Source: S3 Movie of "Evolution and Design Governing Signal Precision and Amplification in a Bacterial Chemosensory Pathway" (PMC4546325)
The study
The authors study how the Frz chemosensory system of the rod-shaped bacterium Myxococcus xanthus controls its two surface motility systems, A-motility (Agl-Glt machinery) and S-motility (type IV pili), including reversals, in which a cell swaps its leading and lagging poles. They compare mutants by tracking single cells in microfluidic chambers.

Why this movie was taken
It shows cells with the romR gene deleted. RomR is a polarity protein that binds MglA and was already known to be needed for A-motility, so its role in reversals could not be tested in the usual assays on A-motile cells. Here cells are on carboxymethylcellulose-coated glass, an assay set up for pilus-driven movement of single cells. Single panel, 40X objective, no fluorescent marker visible; cells appear as dark rods on a light background. One frame every 15 s for 30 min, played at 15 frames per second. No scale bar is visible. The caption does not say whether isoamyl alcohol, a stimulant of Frz signalling used in many of these assays, was added.

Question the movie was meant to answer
How do single cells without RomR behave on this surface, in terms of movement and direction?

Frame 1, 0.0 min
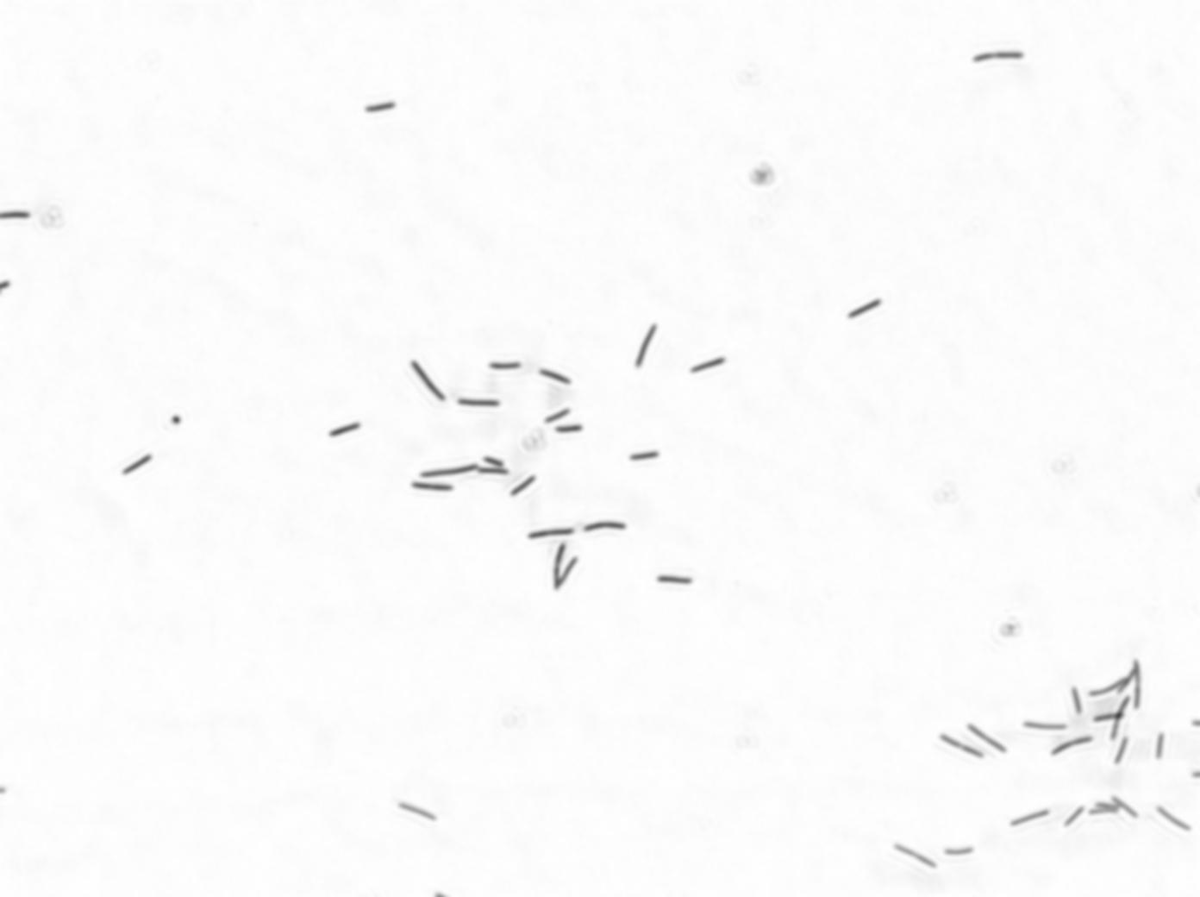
Myxococcus xanthus is a rod-shaped predator that moves along its long axis, with one pole leading. Type IV pili extend from the leading pole, adhere and retract to pull the cell forward (S-motility), while Agl-Glt complexes grip the surface along the cell body (A-motility). From other work, the small GTPase MglA, in its GTP-bound form at the leading pole, activates both machineries, and its GAP, MglB, keeps it from accumulating at the lagging pole. Frz signalling triggers reversals by making these proteins swap poles. RomR binds MglA and helps target it to a pole. Losing RomR cripples A-motility, leaving only limited back-and-forth movement on hard agar (PMC3420945), and also weakens S-motility of colonies (PMC3441718, PMC3420945). Carboxymethylcellulose lets pili drive isolated cells, so any travel here is most likely pilus-driven. The experiment asks whether these cells can still move, and whether they can still switch direction.

At the start, the mutant cells lie flat on the surface as intact rods, some scattered singly and others in two loose groups where a few touch or overlap. Most have free space around them, so single-cell behaviour should be readable. About 70% of the separate cells lie within 30° of one common axis, probably because liquid flow lined them up as they settled in the chamber. The two poles look alike without a polarity marker, so this still cannot show which end leads, or whether any cell is moving; displacement over time must reveal that.

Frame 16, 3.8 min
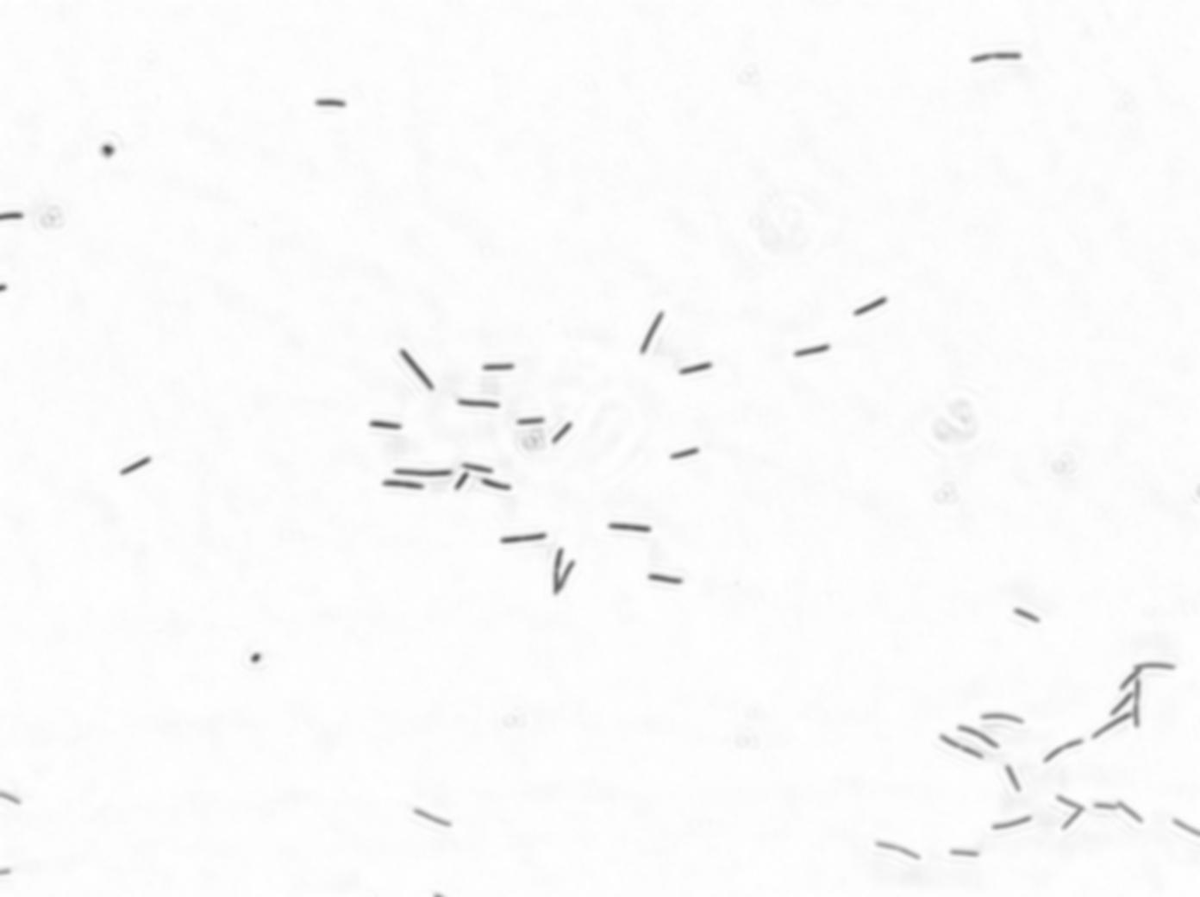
Cells without RomR can still move: several travel along their long axes, most likely pulled by type IV pili at one pole, so MglA probably still supports pilus activity without RomR. One cell leaves the central group and covers nearly four body lengths in a steady run, passing a tilted neighbour that scarcely moves; the cell ahead of it covers about two and a half. An isolated cell barely moves at first, then speeds up in the opposite direction. These opposing paths argue against flow carrying the cells.

Motility is uneven: a long, slightly waisted cell away from the groups hardly shifts, and the end-to-end pair below the central group only eases apart by about half a length each, perhaps because their pili are inactive or fail to grip. Some cells pivot, and one leaving the denser group turns sharply as it goes, as expected if pili pull the leading pole off axis. The clear travellers keep their direction with no obvious reversal, but under four minutes is too short to say that pole switching is lost.

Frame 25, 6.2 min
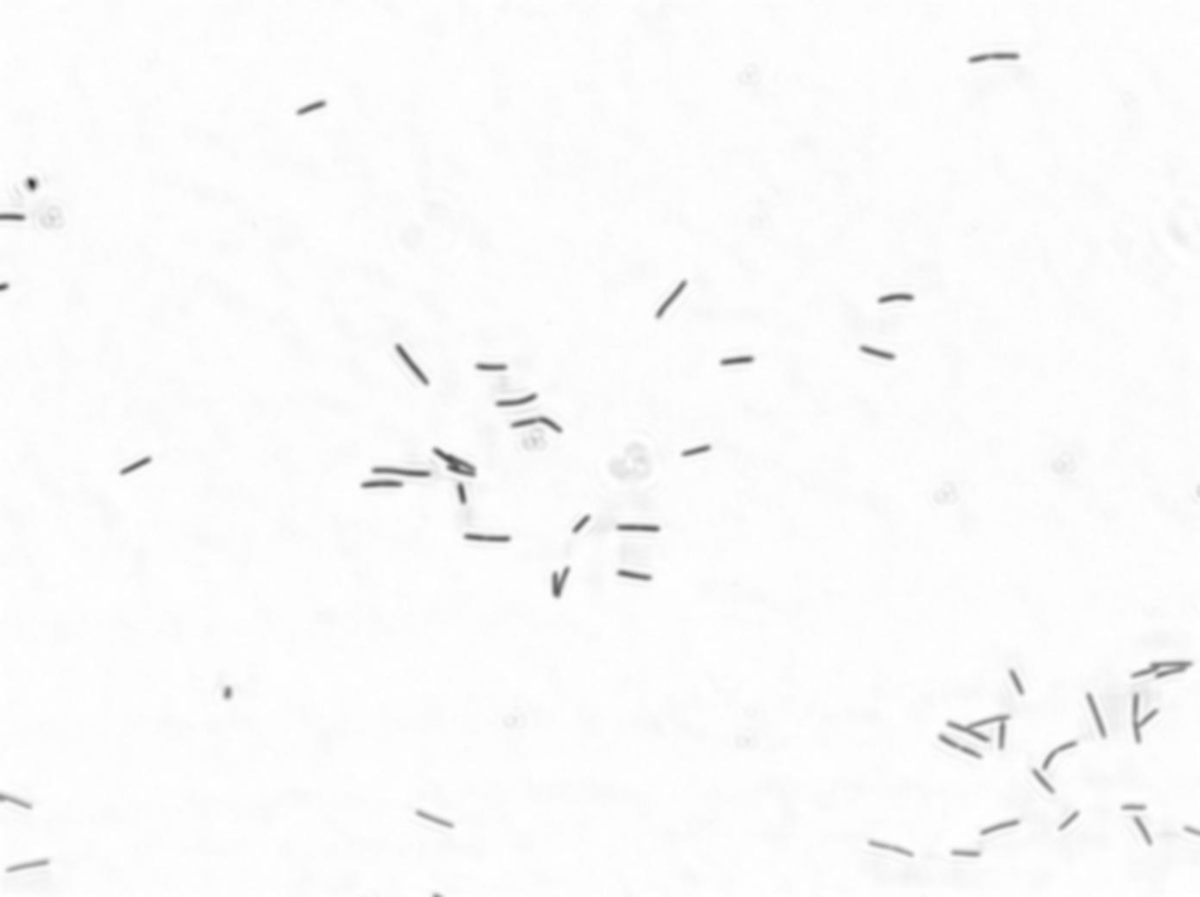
Cells without RomR can redirect their travel while keeping the same leading pole. The lone cell above the denser group sets off in one direction, curves through a smooth U-turn, and ends up heading nearly the opposite way with the same end in front. A Frz-driven reversal would look different: the cell would stop and back out along its old path. Probably, off-axis pilus retractions swing the leading pole round step by step.

The two cells far ahead of the central group keep going the same way, by about one and two body lengths, while suspended particles drift against them, which strengthens the case for active motility. The movement is jerky: one of these two nearly stalls before advancing again, and a cell at the edge of the central group slowly tilts, then apparently darts into its neighbours, as expected if pilus grip is intermittent. The isolated cell that sped up earlier has now stalled; its slight backward shift is too small to count as a reversal. No clear pole switch is visible so far.

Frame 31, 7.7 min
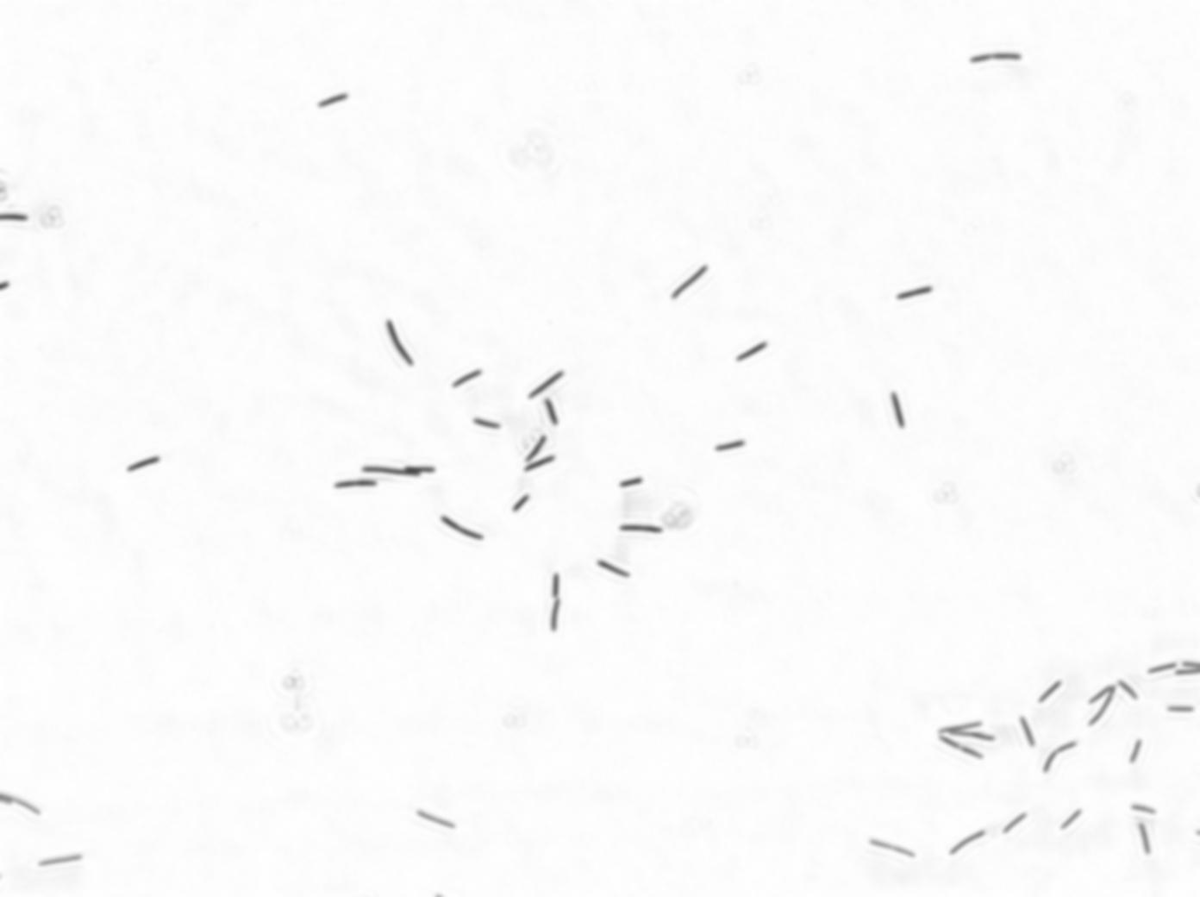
Cells without RomR keep changing course by steering, and contacts between them are brief. The small cell just outside the central cluster curves through well over a right angle in about 1.5 min, and one of the two far-ahead cells swings by about 60° while advancing one and a half body lengths. Both turns look gradual, as expected if off-axis pilus retractions pull the same pole round.

Neighbours also come apart: a touching pair separates as one cell pivots and the other slides away, while two cells in a V end up end to end. Cells leave the cluster in opposite directions, and one that had crept along speeds up late, consistent with intermittent pilus grip.

The isolated cell now backs out. Between 6.2 and 7.7 min it slides about two-thirds of a body length back along its earlier path, its axis staying within a few degrees, at up to about a fifth of a length per frame. Cells elsewhere move the opposite way and stationary cells do not shift, so a pole switch is a good explanation, though drift of a loosely attached cell remains possible.

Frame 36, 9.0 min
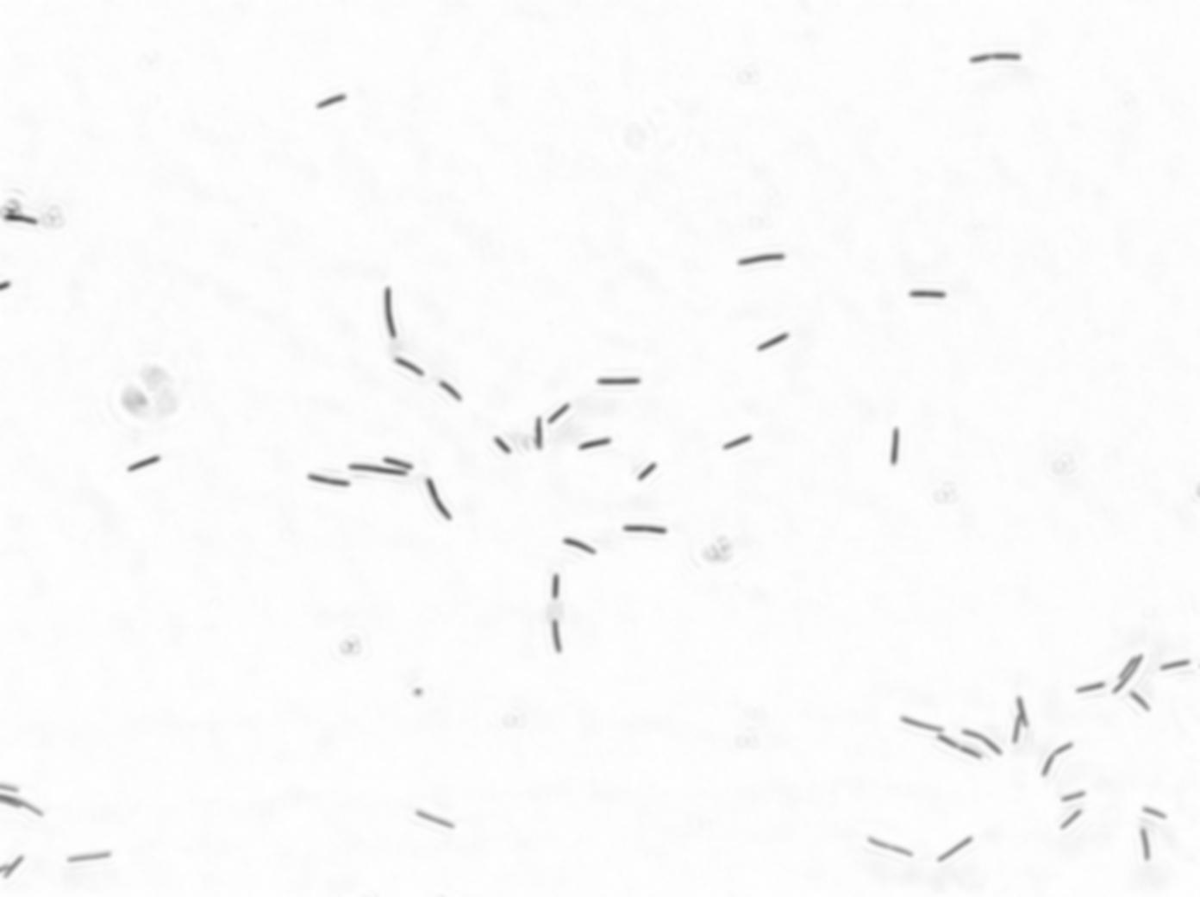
Cells without RomR are still sorting themselves by contact and steering. Two short cells at the edge of the central group each travel about two body lengths toward the longer curved cell outside it, moving fastest at first and then slowing as the three form an end-to-end file. Pili are known to bind exopolysaccharide on neighbours and trails, which could guide this alignment, though a chance meeting is also possible.

Elsewhere contacts dissolve. In the cluster, one cell slides away about two body lengths and another turns gradually as it leaves, while a cell they had touched swings round almost in place, as if pulled sideways or no longer braced. The end-to-end pair also parts as only the lower member moves.

No traveller clearly stops and backs out here. One lone cell toward the edge slides slowly lengthwise by about two-thirds of a body length, too little on its own to establish a reversal, and the other isolated cells barely move, so activity remains very uneven.

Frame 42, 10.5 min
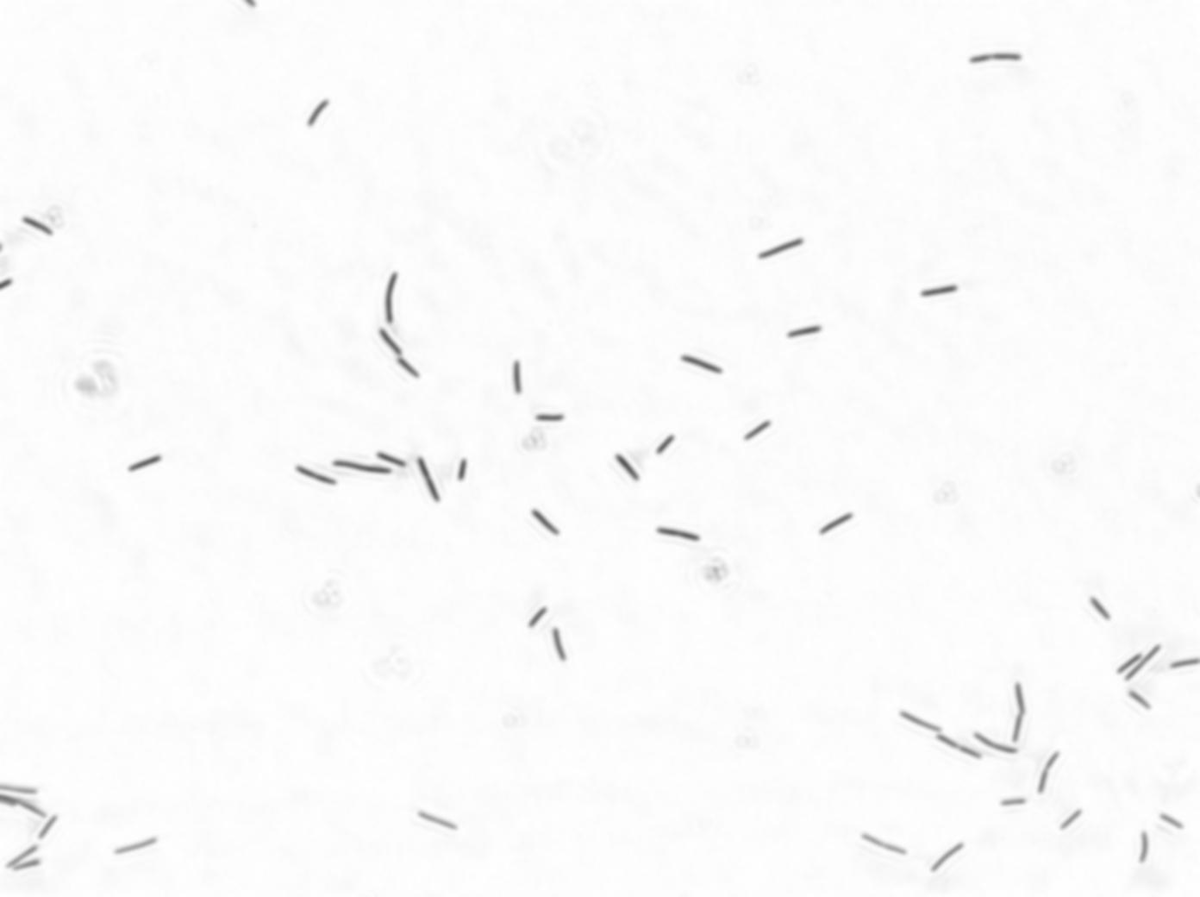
Cells without RomR keep travelling with one pole in front and change course by steering, so the central cluster is opening outward. Its member nearest the curved cells swings smoothly from moving away, through a broad arc, to end nearly perpendicular beside them, where it halts. The cell far ahead that had turned perpendicular advances about two and a half body lengths, bending round by roughly 60° with its fastest stretch late. Another tilts one way, then the other, over about two lengths before stalling, as expected if successive pili grip on alternate sides.

Activity comes in bursts: one cell in the denser group slides about two lengths within 15 s, then stops, perhaps as bound pili retract and then lose grip. The three-cell file has closed up because its two short members keep moving while the curved one scarcely advances.

The isolated cell that had backed out now goes forward again by about half a length, its original front end swinging round by over 30°. Its brief back-out therefore ended with the first pole pulling once more, as two successive switches would give; a slip and renewed grip would look similar. No other traveller clearly backs out.

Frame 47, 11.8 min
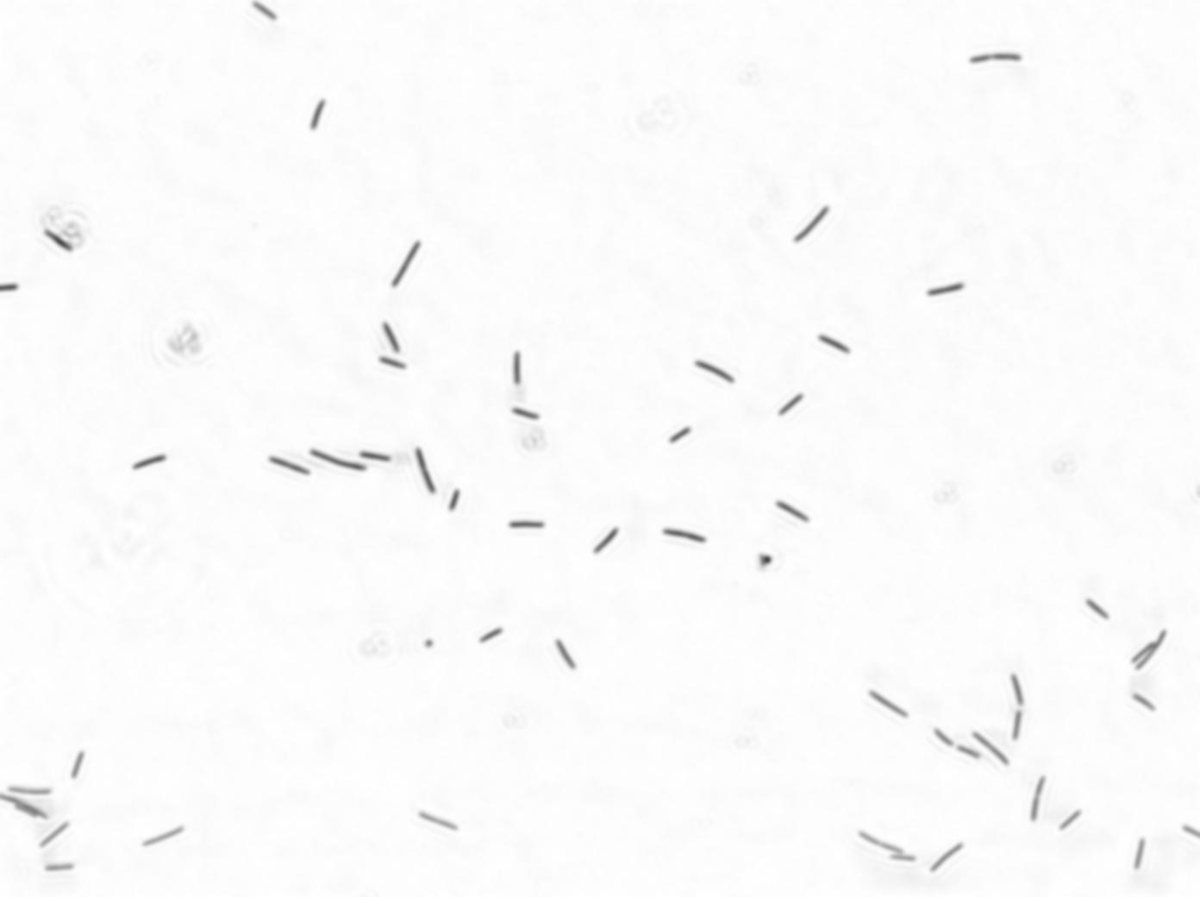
Cells without RomR still steer well, and no traveller clearly backs out along its path. The cell on the inner side of the central group moves over two body lengths while its axis swings through roughly 90°, in successive steps with the same end in front. A cell farther out likewise flattens, then tilts the other way while advancing just over one length. Their neighbours move the opposite way, so flow cannot explain the turns; off-axis pilus retractions probably do.

The three-cell file opens because the curved cell, nearly still before, straightens and pulls away, while the short cells mostly pivot. Contact therefore did not hold them together for long. By contrast, three cells in the central row shift together by about half to two-thirds of a length, perhaps keeping contact through surface polysaccharide.

In the denser group, one short cell apparently runs about five lengths past a neighbour and stops beside another. The isolated cells barely move, so pilus activity or grip remains very uneven.

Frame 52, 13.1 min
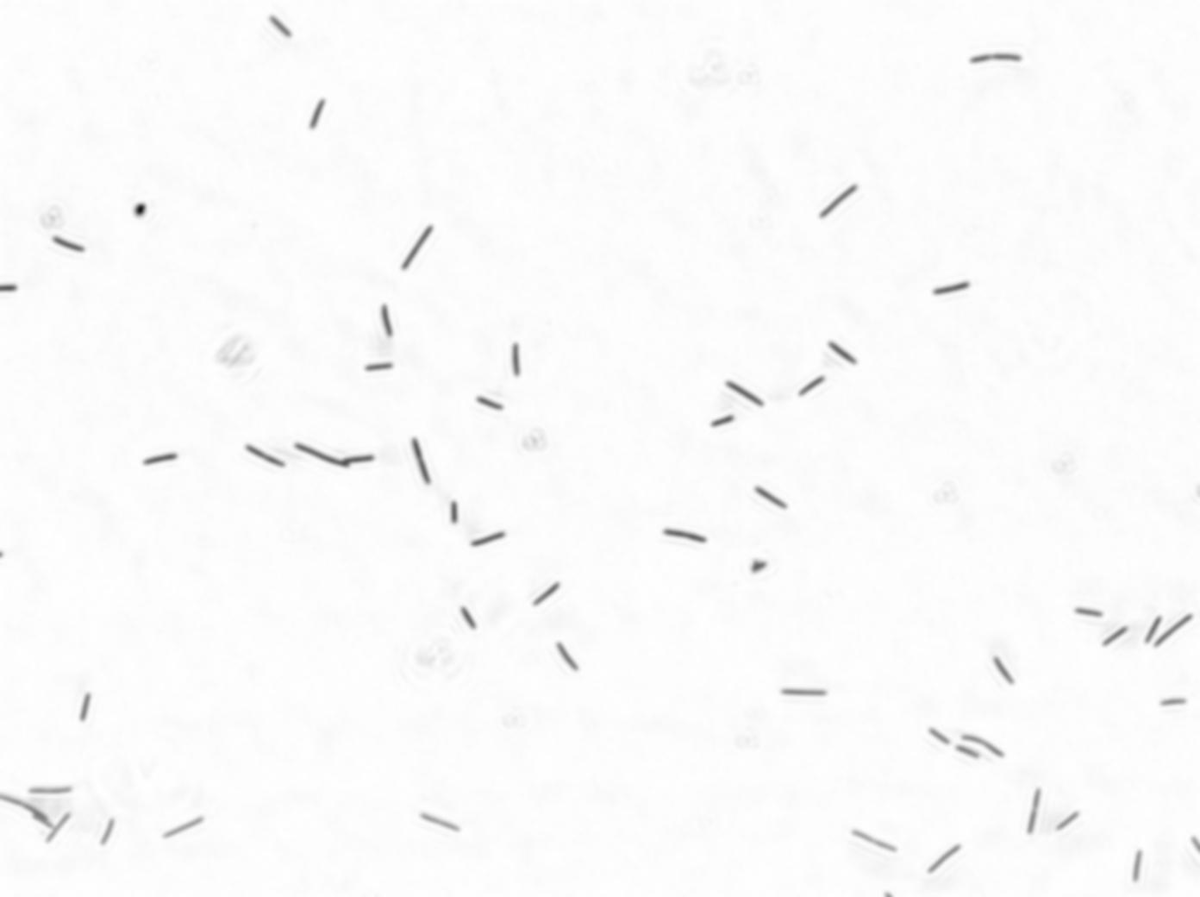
Cells without RomR continue to travel by steering with one end ahead, and again none clearly stops and backs out. One longer cell leaving the denser group covers nearly two lengths, picking up speed midway as its axis swings toward the line of travel. In the central group, one cell slides about two lengths, then slows sharply, while its neighbour creeps about one length. Such uneven progress fits pili gripping and letting go.

A short cell below them turns gradually, then swings by over 50° within the last 15 s with little advance. Sudden release of one attached pilus could produce this slingshot-like turn, known in other piliated bacteria, though a particle drifting alongside may have nudged it.

A suspended object to the right of the central group comes into focus by 12.1 min as a compact dot, then holds its place, jiggling by only a few tenths of a cell length. It may be a cell that landed on one pole, though debris sticking to the surface would look similar.

Contacts remain brief: the end-to-end pair in the denser group opens into a V, and one partner apparently runs off several lengths. The central row still moves together, but its front cell pulls ahead. Meanwhile some cells stay put, so pilus activity or grip differs between cells.

